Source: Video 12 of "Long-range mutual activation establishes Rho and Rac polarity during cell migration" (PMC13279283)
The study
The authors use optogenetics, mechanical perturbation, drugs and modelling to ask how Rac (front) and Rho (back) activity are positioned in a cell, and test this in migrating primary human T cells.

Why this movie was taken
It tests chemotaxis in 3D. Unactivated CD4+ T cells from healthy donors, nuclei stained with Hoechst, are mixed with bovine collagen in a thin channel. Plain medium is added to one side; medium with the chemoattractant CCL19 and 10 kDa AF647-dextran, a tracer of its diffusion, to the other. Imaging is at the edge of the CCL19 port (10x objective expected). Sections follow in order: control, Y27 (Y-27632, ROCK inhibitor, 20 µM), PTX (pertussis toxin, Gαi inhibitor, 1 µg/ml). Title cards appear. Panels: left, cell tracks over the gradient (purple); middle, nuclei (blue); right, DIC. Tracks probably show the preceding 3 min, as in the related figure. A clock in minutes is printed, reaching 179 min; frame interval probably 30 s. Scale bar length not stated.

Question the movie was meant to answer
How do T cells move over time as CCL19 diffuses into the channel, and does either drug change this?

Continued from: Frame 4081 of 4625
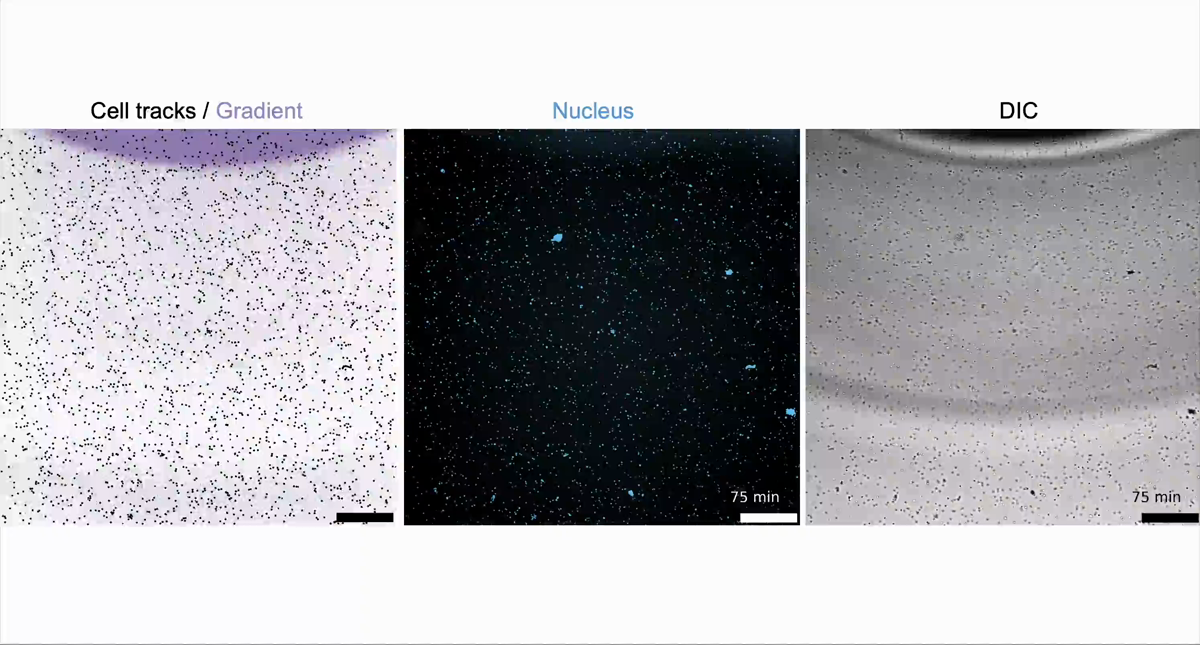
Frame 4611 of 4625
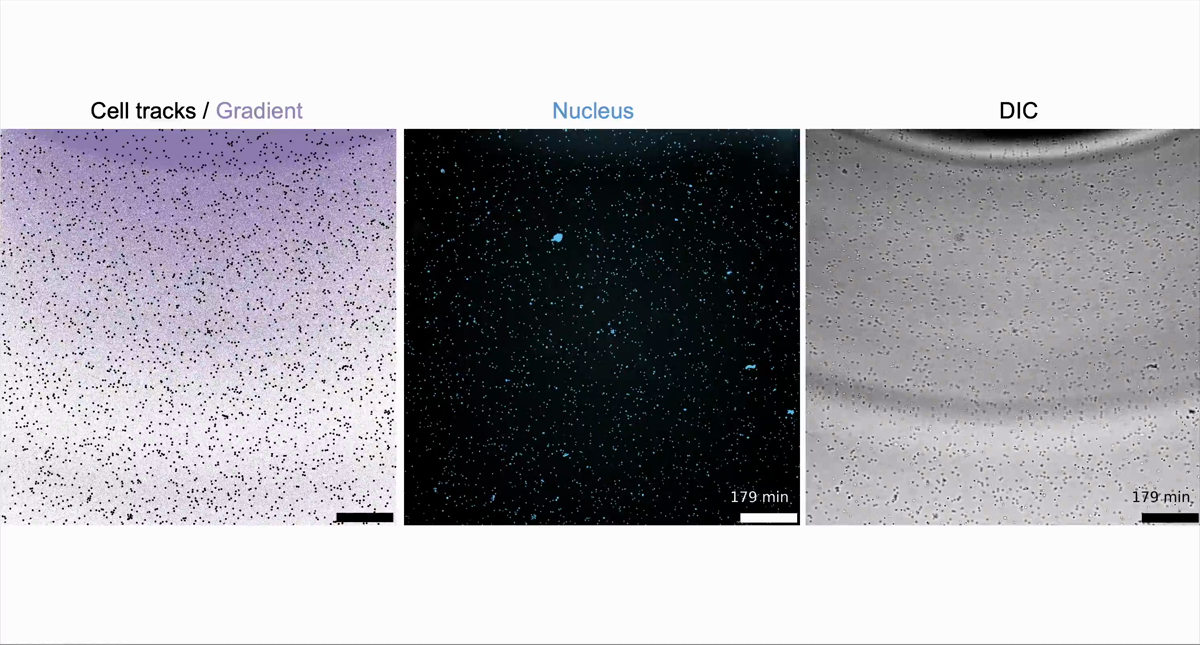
The mTOR-inhibited T cells never mount a wave of recruitment: tracks are still dots throughout the gel at 179 min, and recognisable groups of cells keep their arrangement from 75 min onward. Dextran spreads in from the port as a graded front, clear in the nearer gel by about 100 min and reaching roughly mid-field by 163–179 min. Delivery looks somewhat slower than in the control but faster than in the pertussis toxin gel, so late CCL19 does not explain the stillness, especially as control and ROCK-inhibited cells crawled ahead of visible dextran.

mTOR kinase activity therefore appears necessary for CCL19 to start crawling, whereas full ROCK activity was not. Even basal wandering is absent, so the motility machinery itself may be disabled; without motion, sensing and steering cannot be judged. In neutrophils mTORC2 does not simply drive protrusion: it restrains actin assembly, and losing it leaves overlarge fronts and defective chemotaxis [PMC4900667]. T cells here might likewise fail to organise one front and one back. Nuclei are not lost, but Hoechst also labels live cells, so poor health, mTORC1 loss and off-target effects remain possible.

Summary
Resting human CD4+ T cells in collagen probably sense CCL19 through CCR7, whose Gαi signalling is known to promote Rac-driven protrusion, while ROCK and myosin II contract the rear. Control cells were mostly still at 12 min, crawled near the port by 31 min, and were recruited outward until the farthest strip moved by about 135 min, ahead of visible dextran. They also drifted up the gradient, with about 60% of steps toward the port, and kept moving without clear slowing behind the wave. In the second gel, labelled Y27 on its title card, a similar wave began between about 50 and 60 min and reached the far edge by about 165–179 min; cells moved about half as far but still steered toward the port. Most pertussis toxin-treated cells stayed at rest, with a scattered crawling minority like the control's at the start; there was no wave and no steering through 179 min. In a fourth gel, labelled with the mTOR kinase inhibitor KU-0063794, cells stayed almost motionless from 4 to 179 min, although dextran eventually reached about mid-field. Nuclei did not visibly accumulate at the port in any gel.

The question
The movie largely answers this. As CCL19 spreads, control cells change from rest to crawling in an outward wave, with a modest bias toward the port (frames 221–1211): mainly chemokinesis with some chemotaxis, as reported for human T cells under agar [PMC8033042]. ROCK inhibition delays the wave and shortens movement but spares the bias (frames 1441–2351); slower delivery could explain part of the delay. Pertussis toxin removes both wave and bias, supporting a need for Gαi (frames 3081–3541). Movement there rises only about one and a half times, across the whole field, where control movement near the port rises about eightfold. Limits are one gel per condition, no direct view of CCL19, and uncertain matching of dextran display between gels.

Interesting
1. mTOR-inhibited cells do not start crawling, even at the port, and lack basal wandering (frames 3661–4611). mTOR, perhaps mTORC2, may be needed to organise or power movement. In neutrophils mTORC2 restrains actin assembly and is needed for chemotaxis [PMC4900667]. The stillness is clear; the cause is uncertain, since poor health or off-target effects could produce it. Test viability, drug washout, Rictor versus Raptor loss, and Rac and Rho reporters.

2. ROCK-inhibited cells move less but steer at least as consistently: about 65% of steps near the port go toward it (frames 2021 and 2351). Contraction may set how far a cell gets, perhaps by pushing the nucleus through pores, while the front chooses direction. The bias is clear; the comparison with the crowded control tracks is less so. Test looser and denser collagen, several inhibitor doses, and a myosin II inhibitor.

3. Cells nearest the port keep crawling for over an hour in CCL19 without clear slowing (frames 1211 and 2351), although CCL19 makes T cells internalise CCR7 in other work [PMC13590099]. Receptor reserve, recycling or a self-sustaining motile state could explain it. I am fairly sure of the steady movement, not of its cause. Measure surface CCR7 and speed together, and wash CCL19 out.

